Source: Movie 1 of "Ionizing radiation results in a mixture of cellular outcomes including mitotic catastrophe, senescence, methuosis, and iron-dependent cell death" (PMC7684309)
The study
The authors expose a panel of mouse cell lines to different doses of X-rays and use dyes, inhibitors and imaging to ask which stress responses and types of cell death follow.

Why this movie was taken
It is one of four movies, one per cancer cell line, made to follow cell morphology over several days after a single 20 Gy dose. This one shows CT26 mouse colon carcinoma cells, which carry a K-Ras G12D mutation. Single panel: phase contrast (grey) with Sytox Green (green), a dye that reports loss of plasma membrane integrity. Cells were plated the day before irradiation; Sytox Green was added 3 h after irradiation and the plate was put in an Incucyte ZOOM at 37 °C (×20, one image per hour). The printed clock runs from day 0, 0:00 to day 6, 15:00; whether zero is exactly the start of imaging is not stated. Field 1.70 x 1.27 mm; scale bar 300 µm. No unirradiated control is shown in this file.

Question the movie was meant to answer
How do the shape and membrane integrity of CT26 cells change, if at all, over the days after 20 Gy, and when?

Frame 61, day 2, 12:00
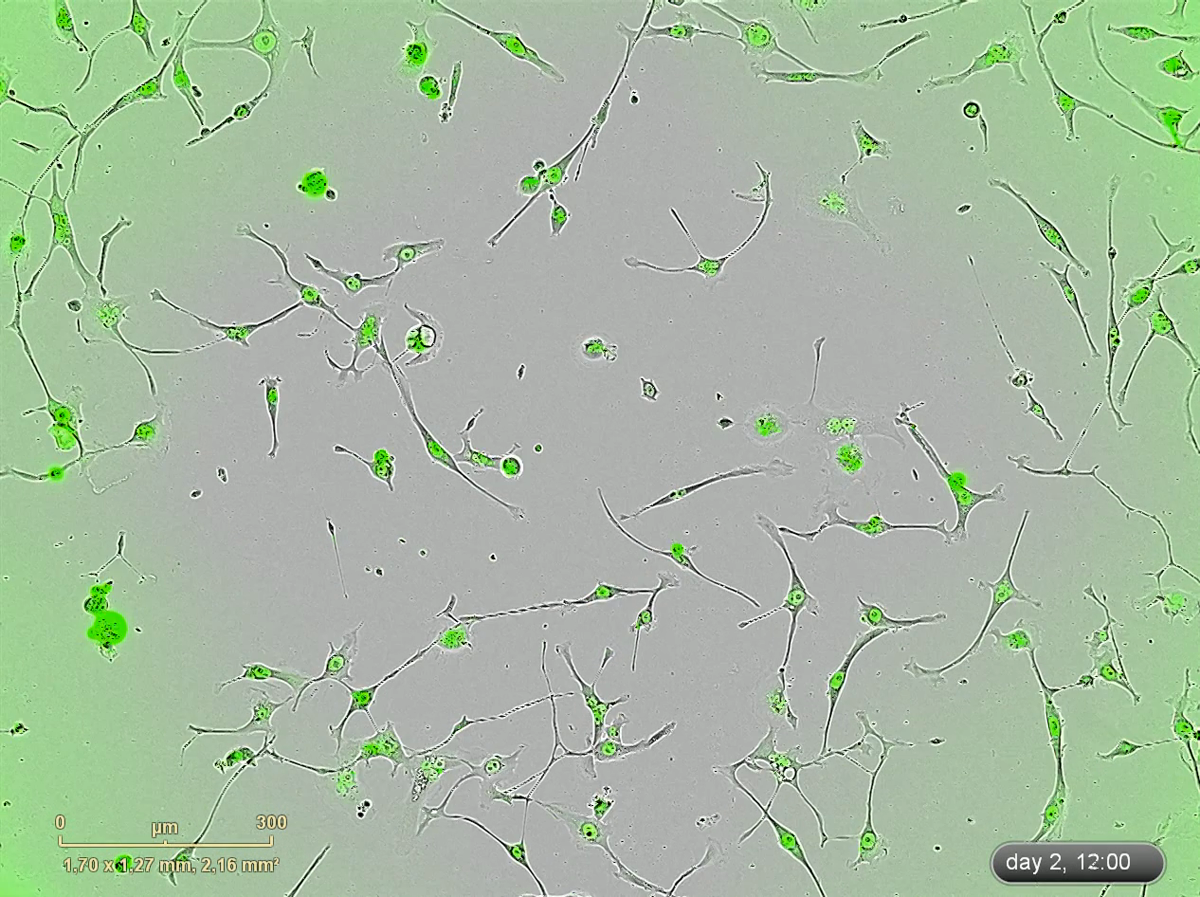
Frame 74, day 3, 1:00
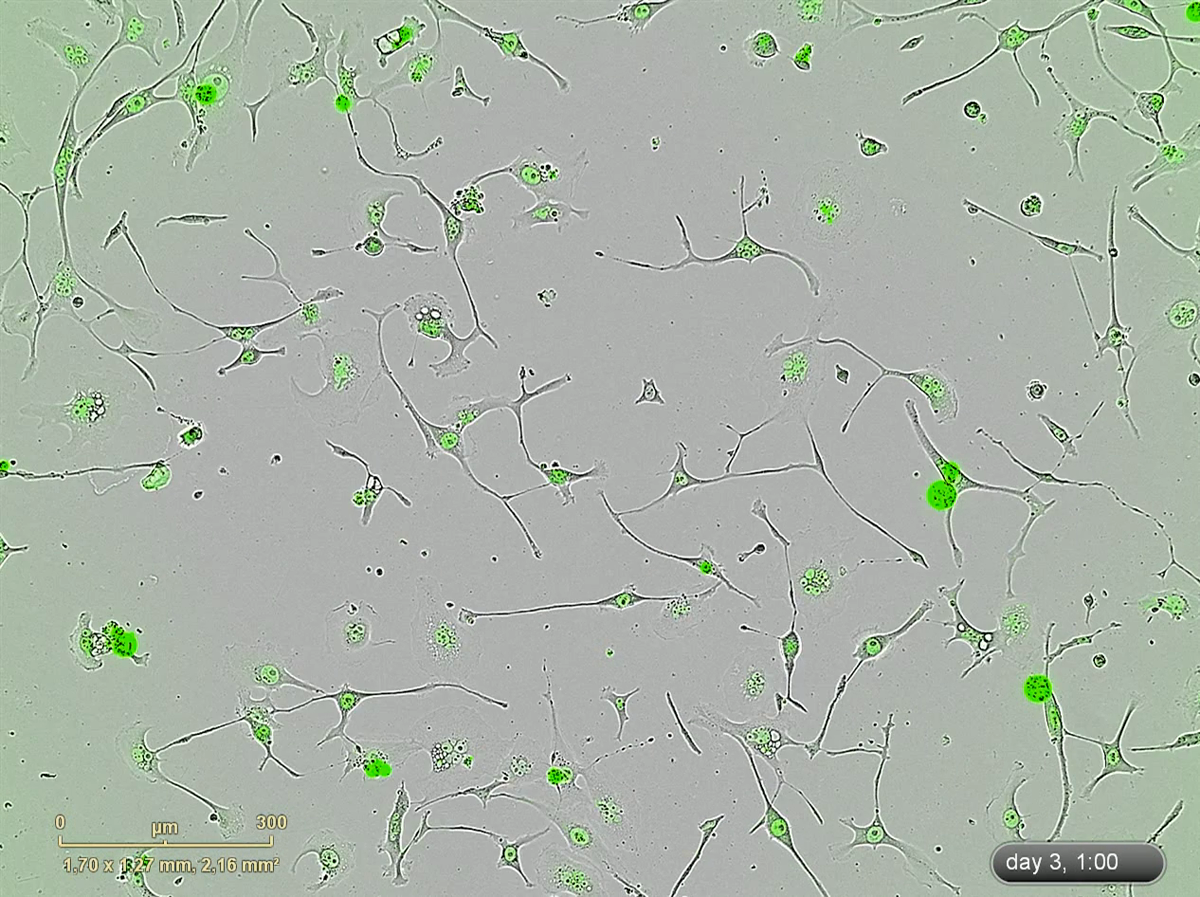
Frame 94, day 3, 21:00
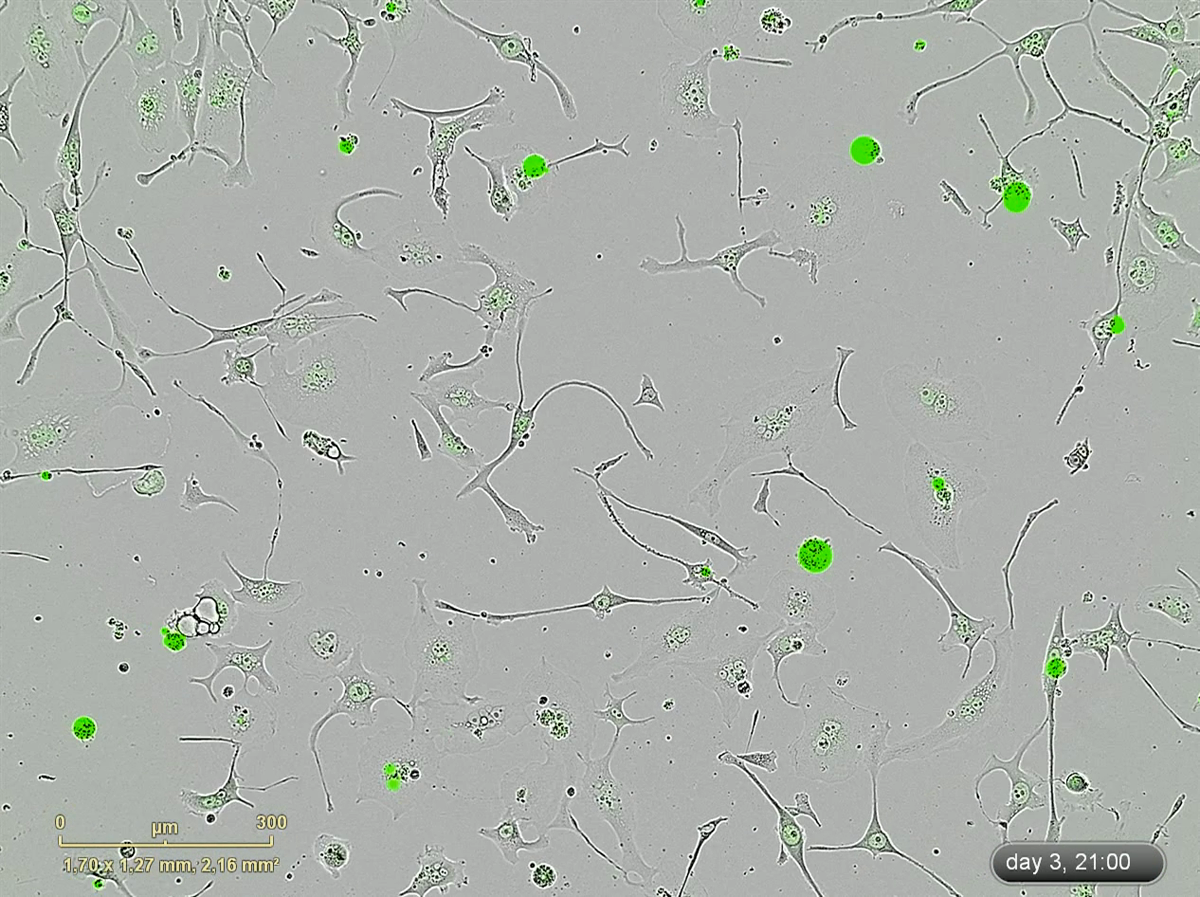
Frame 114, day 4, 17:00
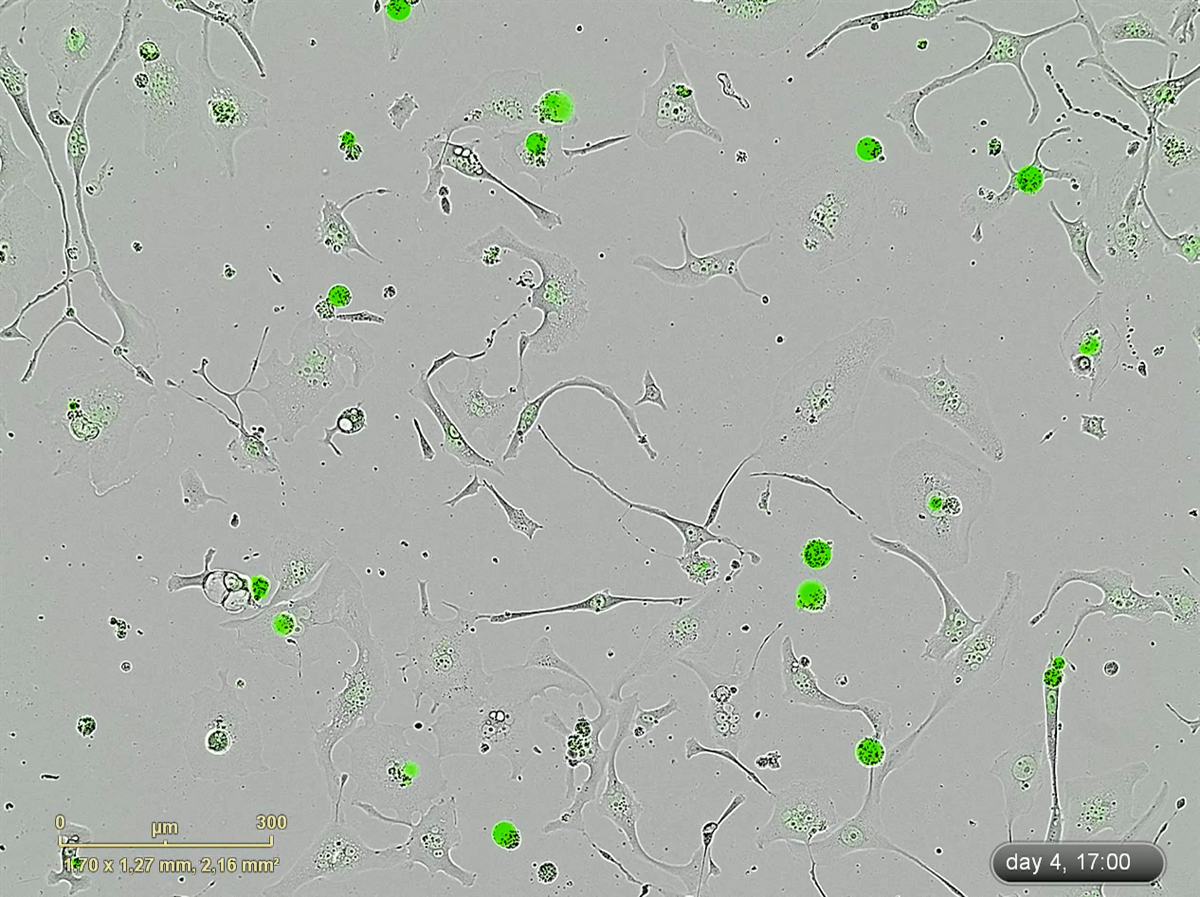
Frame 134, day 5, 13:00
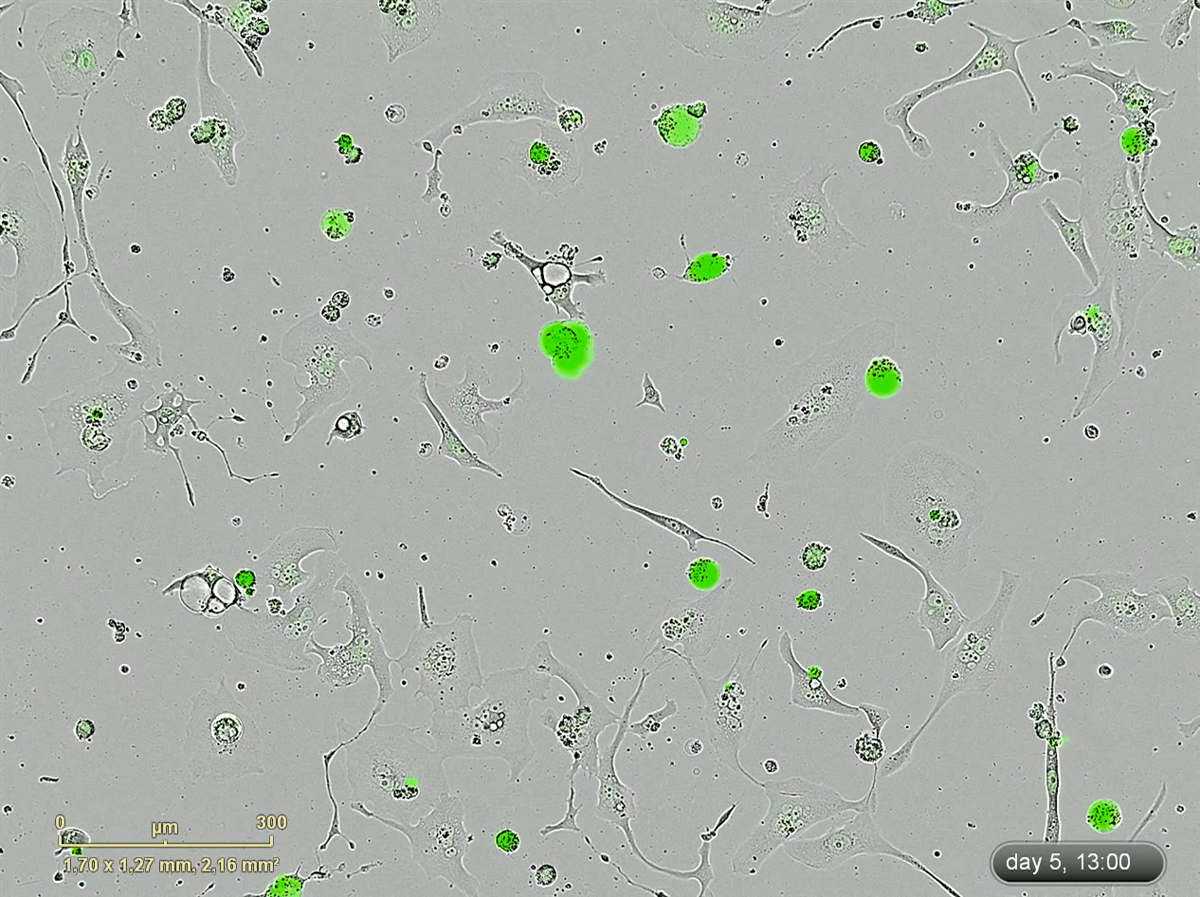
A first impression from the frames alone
Large clear vacuoles tend to arise in cells that already carry or touch dead material. Seen: the lower-left carrier holds a large bright corpse by frames 60-69 and shows clear vacuoles beside it by frames 73-78, much enlarged by frame 87. The smaller cell to its upper right has bright or dark granules at frames 55-64 and phase-bright vacuoles from frame 69. Inference: uptake of corpses may overload lysosomal or phagosomal processing and drive vacuole swelling, linking cell clearance to a vacuolated phenotype. Against a simple rule: the upper-central cell is vacuolated at frame 119, before the large corpse beside it appears at about frame 132, and only a few cells are involved.

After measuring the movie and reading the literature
Vacuoles do not track contact with corpses
Only 4 of 14 vacuole-forming sites in irradiated CT26 cells lay against a dead cell when vacuoles appeared, about the same share as other cells (25%), and in the two best examples the corpse stayed outside, so the movie does not support corpse uptake as the general cause.

After 20 Gy, some CT26 cells fill with large, clear, dark-rimmed vacuoles. The first reader saw several of them against Sytox-bright corpses and suggested that eating corpses overloads their digestive compartments. The tests that would settle cause (blocking uptake, labelling corpses or vacuoles) cannot be run on a movie. The one that can, whether vacuoles arise beside corpses more than chance, came out against the claim.

At vacuole onset, 4 of 14 sites lay within 20 µm of a corpse, against 273 of 1,082 other nuclear objects in the same frames (29% against 25%, Fisher p = 0.76). About half of the nuclei trackable around frames 63-70 had been within 15 µm of a corpse in the previous ten hours. One cell vacuolates with the nearest corpse 413 µm away; another does so just after rounding and respreading lobulated.

Two of the three named cells do show contact first. The lower-left cell has a corpse at frame 59 and vacuoles from about 68-71; the smaller cell has a bright body at 56 and vacuoles from 64-67. In the third the corpse comes after the vacuoles. Neither leading cell swallowed its corpse whole: the smaller cell walked away from it at 76-84, vacuoles intact, and the lower-left corpse stayed a separate body and was apart by 137.

Some results go the other way. Four of the five onsets at frames 62-71 were beside corpses, in a window I chose afterwards and when contact was most common. The few vacuolated MCA205 cells seen touch corpses, and 1 of 4 vacuolated 71-7 cells at frame 108 was within 20 µm of one. Dark Sytox-negative debris is not counted. A modest effect therefore remains possible.

Contact is still not necessary: three isolated 71-7 cells build huge vacuoles about 190-295 µm from any bright corpse. Nor does it seem sufficient: many MCA205 cells carry corpses without large vacuoles (not counted).

The paper plots these vacuoles as methuosis-like (Figure 7) and appears to show two of these very cells, with green corpses, in Figure S6a, without discussing contact. The nearest opened paper describes senescent MCF7 cells that engulf live neighbours and keep an empty-looking vacuole for hours (PMC10669708); such engulfment was not seen here.

I infer cell-autonomous vacuolation with mostly incidental corpse contact. What the vacuoles are, and what drives them, is untested.

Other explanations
1. Corpse or fragment uptake overloads phagolysosomes (the reader's). For: time order in 2 named cells and 4 of 5 onsets at 62-71. Against: corpse stayed outside in 2 of 2 followed; 4/14 against 25% overall; isolated vacuolated cells. As general cause about 0.05; as a contributor in a few cells about 0.15.

2. Engulfment of a LIVE neighbour leaving an empty-looking vacuole (PMC10669708). For: such vacuoles look empty for 12-15 h. Against: no engulfment seen in V1 or the 3 isolated 71-7 cells. About 0.05; V12, a round body over a flat cell, is a possible case.

3. Failed mitosis or senescent flattening upstream of vacuolation. For: V3, 1 of 14, rounded and respread lobulated first; the authors say some methuotic cells were first flat. Compatible with the best explanation; about 0.3 as an upstream step, not tested.

4. Reverse order: neighbours die beside already vacuolated cells, as in the upper-central cell (1 case).

5. Imaging artefact. Rejected for the named cells: dark-rimmed compartments persist over many frames.

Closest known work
Nearest, opened: PMC10669708. Doxorubicin-treated senescent MCF7 cells engulf and degrade neighbours; a large, seemingly empty vacuole persists 12-15 h and then shrinks. Same: treated tumour cells with clear vacuoles tied to a consumed cell. Differs: live prey inside the vacuole, chemotherapy, human breast cells. Left as new here: only an unproven time order of corpse contact then vacuoles, with the corpse outside, in a few irradiated cells.

PMC7684309 (source, opened): same cells, called methuosis, linked to K-Ras; no corpse link discussed.

Openings only, not read: PMC9632905 (engulfment by senescent tumour cells), PMC7048872 (macropinocytic uptake of necrotic debris), PMC6695441 (non-professional phagocytosis), PMC3118192 (methuosis vacuoles from macropinosomes).

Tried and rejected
A brightness-only vacuole detector found nothing at frames 49-65, where vacuoles are visible, and was replaced by a dark-rim hole detector that found the known cells. A check gave no output because of a guard line. Contact at onset: no enrichment. History tracks serve only as a base rate, because linking is crude and the vacuole cells were not tracked the same way. Whole-corpse uptake: not seen in 2 of 2 followed. Not completed at the call limit: PMC9632905 and two literature searches (irradiation with methuosis; senescent engulfing cells), so absence from print is not claimed. Not possible: unirradiated baseline, uptake block, vacuole tracers.

